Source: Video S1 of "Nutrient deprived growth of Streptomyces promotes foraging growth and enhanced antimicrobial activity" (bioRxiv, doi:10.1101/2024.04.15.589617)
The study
The authors grow Streptomyces, filamentous soil bacteria, on agar media with different amounts of nutrients. They compare colony form, nutrients in the agar, secreted proteins, genome sequence, metabolites and activity against other microbes.

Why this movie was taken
To follow a Streptomyces coelicolor colony over a long incubation. The text places it on 0.5x diluted tryptone soya agar; the methods also mention MS agar for dish time-lapses, so the medium is slightly unsure. No mutation or added treatment is mentioned. Single panel, visible light, no fluorescent marker. The methods describe a Raspberry Pi camera with a lens, in a 30°C dark room, with an LED lit only during capture, one frame per hour. The movie opens with a title card; a clock at top left gives days, and the last frame reads 75 d. The file has fewer frames than hourly capture would give. A dark line with tick marks and handwriting near the bottom is not explained; the scale is not stated.

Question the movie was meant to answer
How do the appearance and extent of the colony change, if at all, over 75 days, and when?

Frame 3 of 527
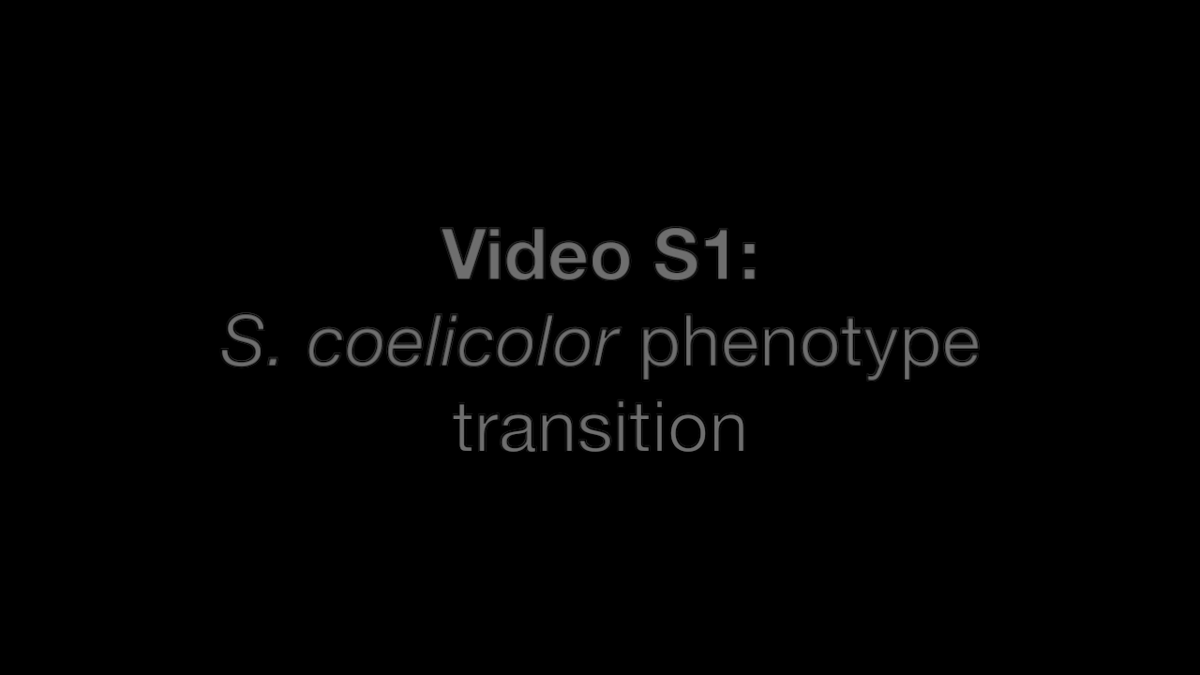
The system is a colony of Streptomyces coelicolor, a soil bacterium that grows as branching filaments rather than as separate dividing rods. From other work, its hyphae extend at their tips, where DivIVA-centred complexes direct new wall synthesis, and they branch into a vegetative mycelium that grips and penetrates the agar. Secreted enzymes digest polymers and proteins outside the cells, and the hyphae import the products. As nutrients run short, the colony classically differentiates: hydrophobic chaplins and rodlins, helped by the SapB peptide, let aerial hyphae break the surface, and the Bld and Whi regulators then lead these to septate into chains of grey-pigmented spores. Antibiotics, including the pigments actinorhodin and undecylprodigiosin, usually appear around this switch, and older mycelium partly dies and may feed newer growth.

In that textbook cycle a colony stays compact and ends in spores. Seventy-five days on probably diluted, nutrient-poor agar tests whether that is really the end, or whether the colony later changes form or resumes spreading.

The colony's state cannot be judged yet, because only the title card is showing. Its words "phenotype transition" announce a change of form but show neither its nature nor its timing.

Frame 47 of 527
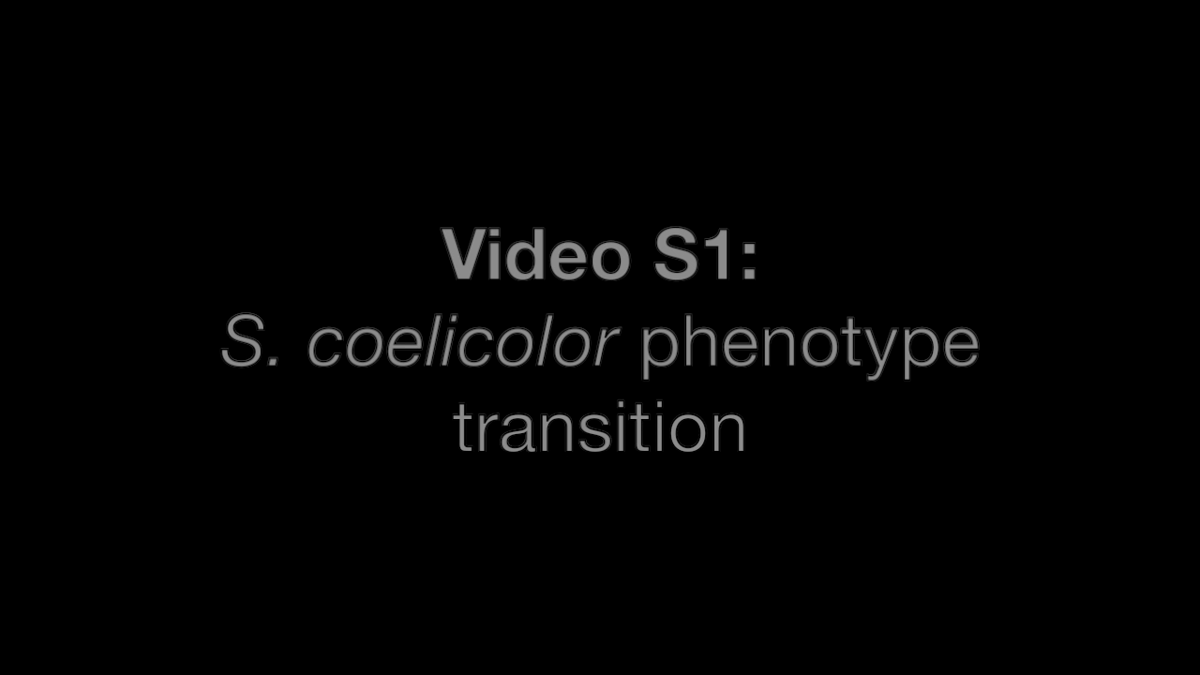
The colony has still not appeared, so nothing about its growth, differentiation or spread can be read from this interval. Only the title card fades in and out, and no incubation clock is running, so these frames represent no biological time and cannot be counted as a lag before spore germination or hyphal outgrowth.

When the colony does appear, the most telling feature will be its margin. An edge that stops while the surface turns fuzzy and then greys would fit the classical path from vegetative mycelium to aerial hyphae and spores. An edge that stalls and later advances again would instead mean that some hyphae kept, or regained, tip growth after the first colony matured, perhaps fed by recycled mycelium or by nutrients beyond the depleted agar. Neither outcome has any support yet.

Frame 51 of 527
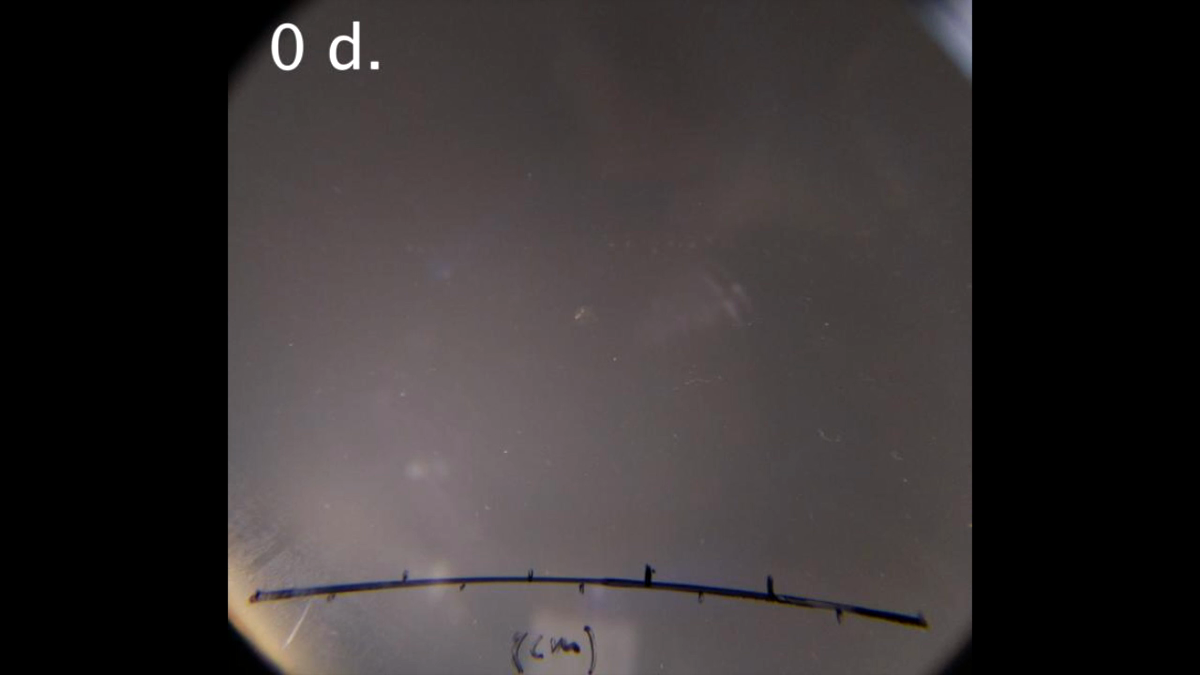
The incubation starts here, at 0 d, with no mycelium dense enough to see: the agar is bare, without a raised, fuzzy or pigmented patch. The inoculum, probably spores, is below what this camera can resolve. A tiny speck near the middle of the dish could be where the cells were placed, but it could equally be a mark on the agar or lid, and only growth from that point will decide.

In other work, wetted Streptomyces spores break down stored trehalose, loosen their walls with hydrolases and send out germ tubes within hours. Branching then multiplies the growing tips, so biomass rises steeply, yet a colony usually takes a day or more to become visible. Bare agar now is therefore expected and says nothing about viability.

The handwritten "(cm)" suggests that the ticked line is a centimetre ruler, which would allow later spread to be judged roughly against it.

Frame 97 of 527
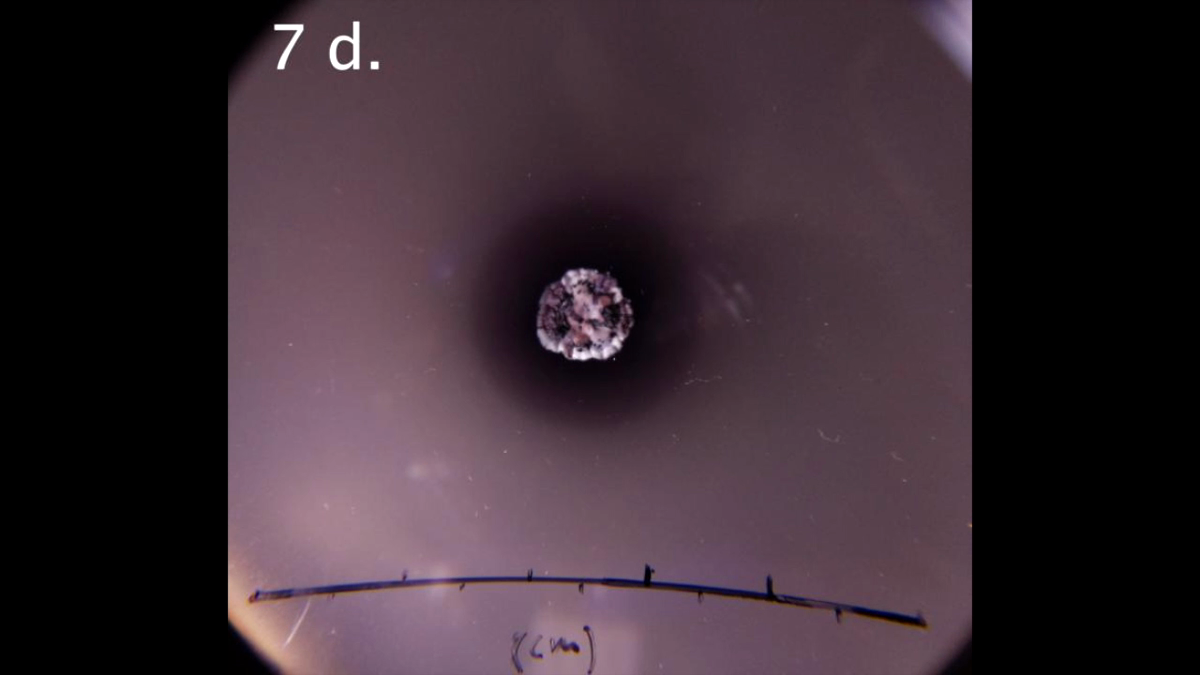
The colony has gone from founding growth to differentiation within a week. The speck was the inoculation site: a pale disc about 0.25 cm wide, ringed by tiny satellite colonies, appears there before the clock leaves 0 d, then merges into one lobed mass by 2 d. This mass widens from about 0.5 cm at 2 d to 0.8 cm at 7 d, so expansion slows after the first days, from roughly 0.5-0.6 to 0.35 mm per day at each edge. By 3 d the mycelium is wrinkled, probably because growth is confined by its grip on the agar and buckles.

A reddish pigment appears near the centre late in day 1, deepens at 2 d and fills the colony by 3 d, probably undecylprodigiosin held in the hyphae. Pale patches from 3-4 d fit aerial hyphae, formed unevenly; mature spores cannot be identified.

The darkening agar reaches well beyond the mycelium with a smooth, fading edge, so it looks like secreted pigment, probably actinorhodin-related, diffusing outward. That is chemical spread, not colony spread, though thin submerged hyphae could be hidden.

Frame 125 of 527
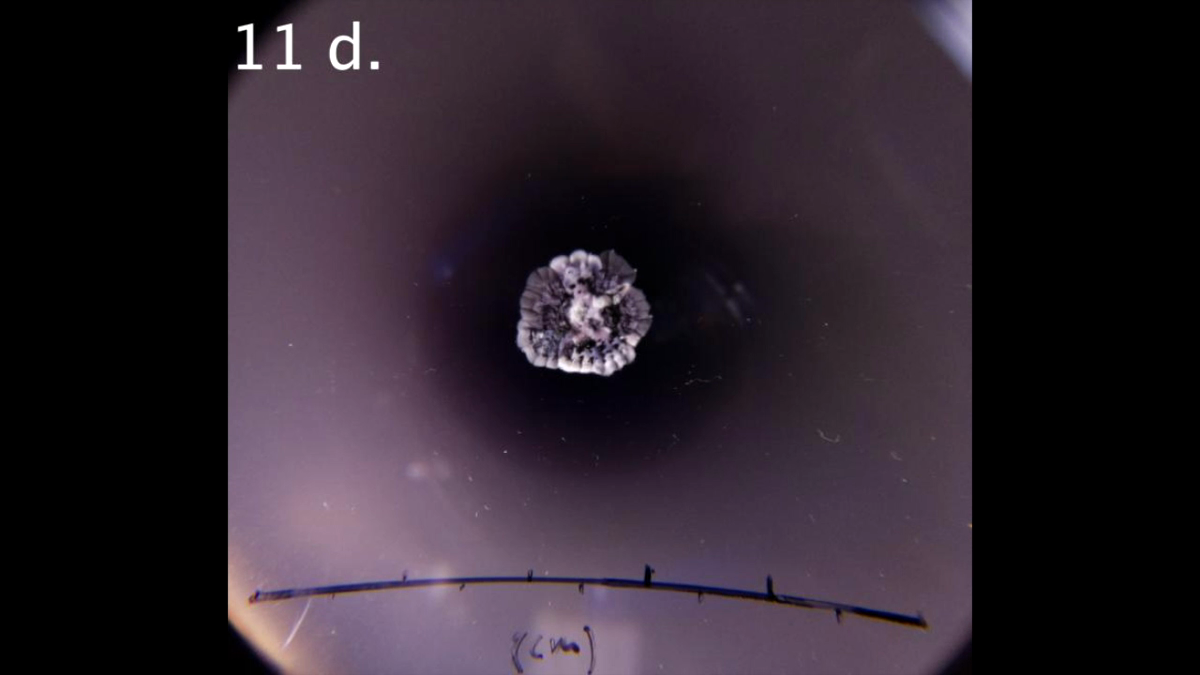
The colony keeps extending its margin while its older centre differentiates, so aerial development has not ended growth. It widens by roughly 40% at a nearly steady rate, from about 0.8 to 1.1 cm if the larger ticks are centimetres; the earlier slowing did not become a stall. Peripheral hyphae are probably still elongating and branching into less depleted agar.

The new mycelium is uneven. Flatter, grey, radially furrowed sectors, including a fan that bulges out from 8–9 d, alternate with white, rounded lobes. The grey could be spores, or mycelium with sparse aerial hyphae. Sectors may reflect local differences in development or heritable variants; in other work, S. coelicolor chromosome ends are often deleted, but appearance alone cannot show that here.

In the centre, reddish mycelium becomes covered by paler growth, whitest from 10 d, which fits continued aerial hypha formation. The pigment halo also widens and darkens, suggesting continued secretion as well as diffusion.

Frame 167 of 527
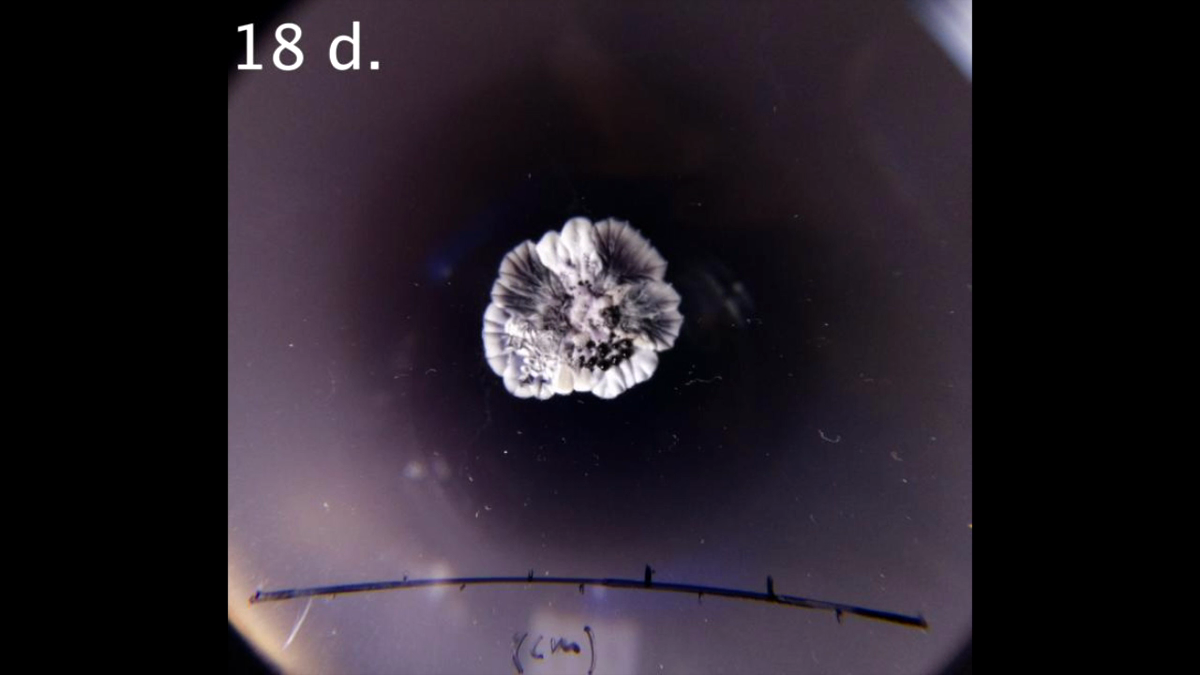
The colony keeps advancing at a nearly constant overall rate, with no stall or burst. It widens from about 1.1 to 1.65 cm between 11 and 18 d, or roughly 0.4 mm per day at each edge. Linear spread fits a growing zone of fixed depth, in which only hyphal tips near the margin contribute while older mycelium is left behind.

Neighbouring white lobes and grey, furrowed fans keep their identities as they lengthen, which supports each sector inheriting its state from its founding hyphae, whether genetic or developmental. Their tips are not equally fast: the lobes along the lower margin already advance at only about 0.25-0.3 mm per day, against 0.4-0.45 in the fans and the other white lobes. White lobes become denser, probably with aerial hyphae; grey fans are darker inside than at their pale rims, through maturation or a thin aerial cover.

Near the centre, dark beads enlarge into glossy clusters that stay behind the margin, in the same slow sector. They are probably pigment-rich exudate droplets held on hydrophobic aerial growth. The halo also widens, yet the colony grows through it, so these secretions do not stop its growth, although local secretion and slower extension coincide here.

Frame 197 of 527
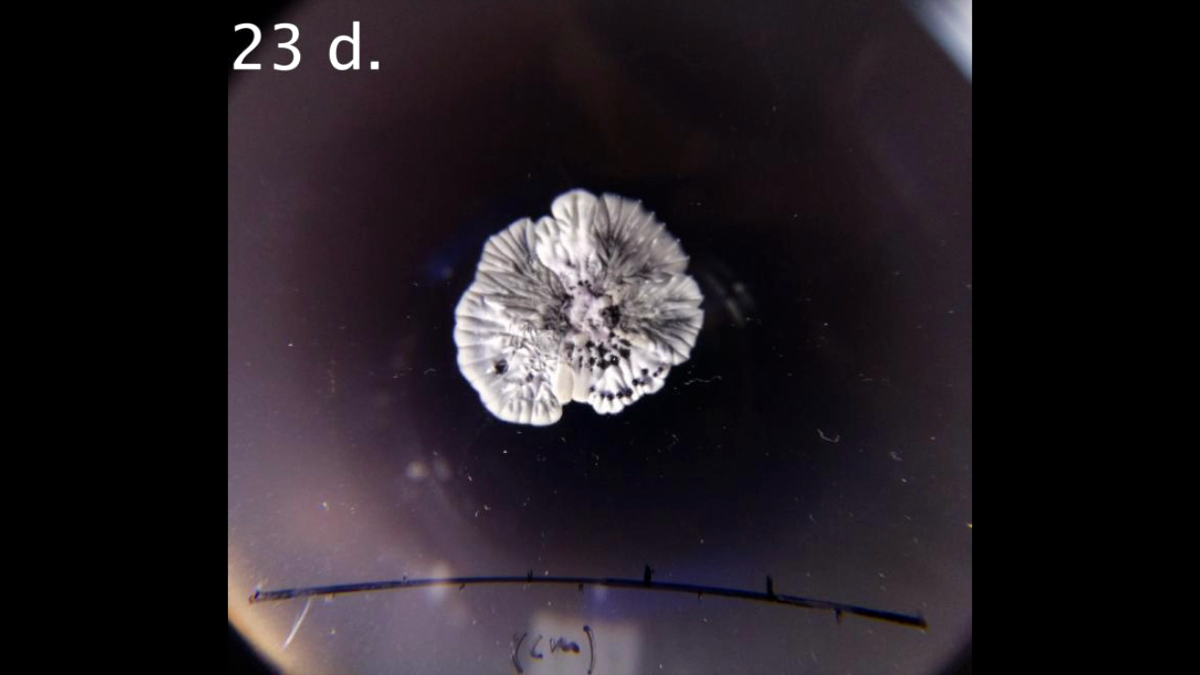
The colony's growth becomes more unequal between sectors. Overall width still rises at about 0.4 mm per day per edge, from roughly 1.65 to 2.0 cm, but the small ivory lobe at the lower margin has almost stopped. The droplet-bearing white lobes beside it advance at about 0.25 mm per day, roughly half the pace of the broad sector on its other side, leaving a notch. The laggards may carry a heritable change, or may put more resources into differentiation and secretion; the images cannot separate these.

New dark droplets appear near the rim of those slow lobes from about 19 d and enlarge, with an isolated one on the opposite lower sector by 20 d. The older central cluster looks smaller and more broken up by 23 d, probably through drying or reabsorption. Exudation is therefore following the maturing mycelium outward.

The grey fans turn paler from the rim inward while keeping their furrows, consistent with aerial hyphae covering them. Their grey was therefore probably exposed, pigmented mycelium rather than mature spores.

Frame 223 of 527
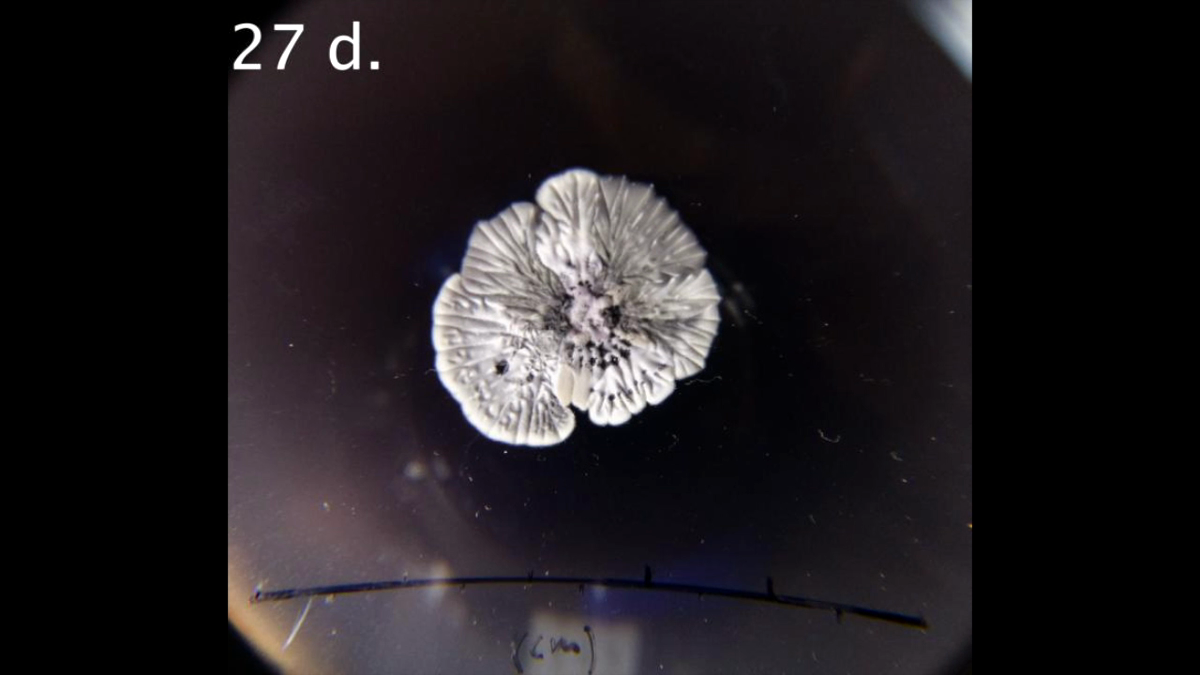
The colony keeps extending its margin, from about 2.0 to 2.3 cm, still near 0.4 mm per day per edge. Nearly four weeks in, there is still no stall followed by renewed growth.

Sectors are diverging further. The ivory lobe remains almost arrested as its faster neighbour passes it, and the grey fan on the opposite side now lags the white sector beside it, leaving a step. Faster hyphae probably also spread sideways and reach fresh agar first, so small differences in extension rate grow into large differences in territory.

Most of the dark droplets near the rim of the slow lobes shrink or vanish from about 25 d, while many central ones persist. Drying, reabsorption or overgrowth by aerial hyphae could explain this, so exudation looks temporary. The large grey fan loses its dark interior, consistent with a thickening aerial layer, and small pale bumps appear there and in the broad white sector. These may be hyphal tufts or clear droplets. Darkened agar reaches farther, suggesting continued pigment diffusion.

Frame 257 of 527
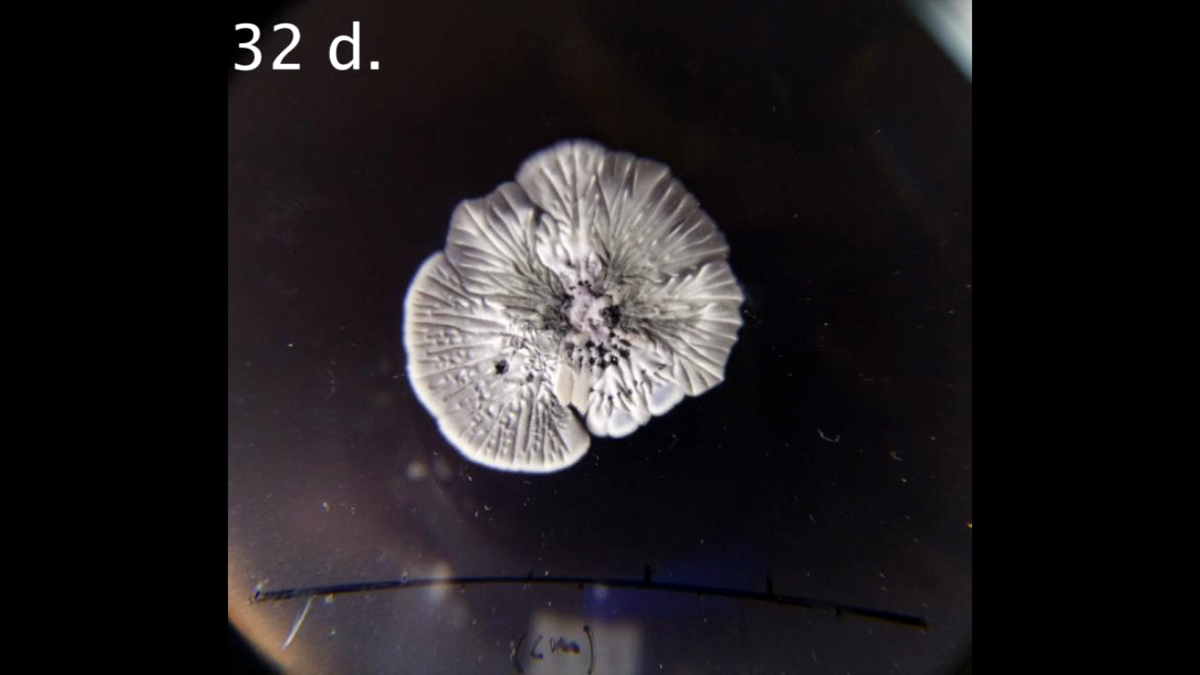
The colony is still extending steadily at its margin, from about 2.3 to 2.75 cm wide, so tip growth past one month continues at near 0.4 mm per day per edge without a stall or burst. The centre and its dark droplets barely change, again placing expansion near the edge.

The sector contest now affects access to agar. The broad white sector spreads sideways as well as outward, and its flank meets the droplet-bearing lobes, nearly sealing the arrested ivory lobe behind it. This supports sideways spread by faster hyphae. The droplet-bearing lobes still advance, at about half the pace.

Behind the broad sector's smooth rim, small bumps multiply in radial rows between the furrows, suggesting that mycelium develops this relief as it matures; tufts, buckling or clear droplets remain possible. By 31-32 d the narrow recessed sector on the opposite side shows darker, smoother mycelium between its ridges near the rim, probably because fewer aerial hyphae cover it. From 28-29 d, one slow lobe shows a smooth, bluish-grey patch near its rim that enlarges, and a second lobe follows at about 30 d, perhaps mycelium with few aerial hyphae, or pigment or liquid at its surface.

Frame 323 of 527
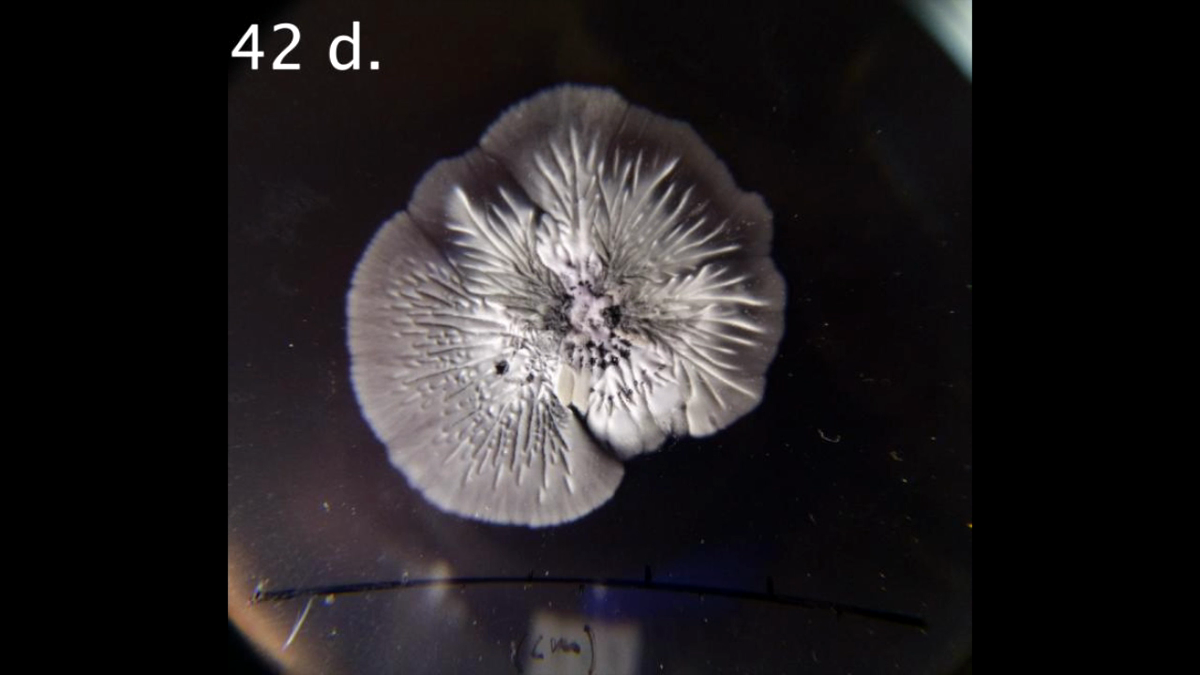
The colony has changed its form of growth without changing its overall speed: it widens from about 2.75 to 3.6 cm, still roughly 0.4 mm per day per edge. Sector by sector, however, the faster margins begin to lay down flatter, smoother, greyer mycelium. The recessed sector and the fan show it from about 33 d, and furrows stop extending around the fast margin at about 34-39 d. By 42 d the smooth mycelium is a broad band, with the older mycelium standing as white ridges inside it.

The peripheral hyphae are probably still extending at their tips but building less biomass or aerial growth behind them, so the dark agar shows through. Less crowded mycelium would also buckle less. The troughs between the older ridges also darken, and the new band dims within days of the front passing, so cover is being lost as well as less being built. Because sectors of different appearance change within about a week, a shared cue such as falling nutrients or accumulated secretions is likelier than one new mutation, with each sector responding at its own time. Grey spore pigment could contribute.

The slow lobes remain whiter and advance at about half speed; a thin grey fringe appears at their edge only at 41-42 d. Their bluish-grey patches turn white, probably as aerial hyphae cover them.

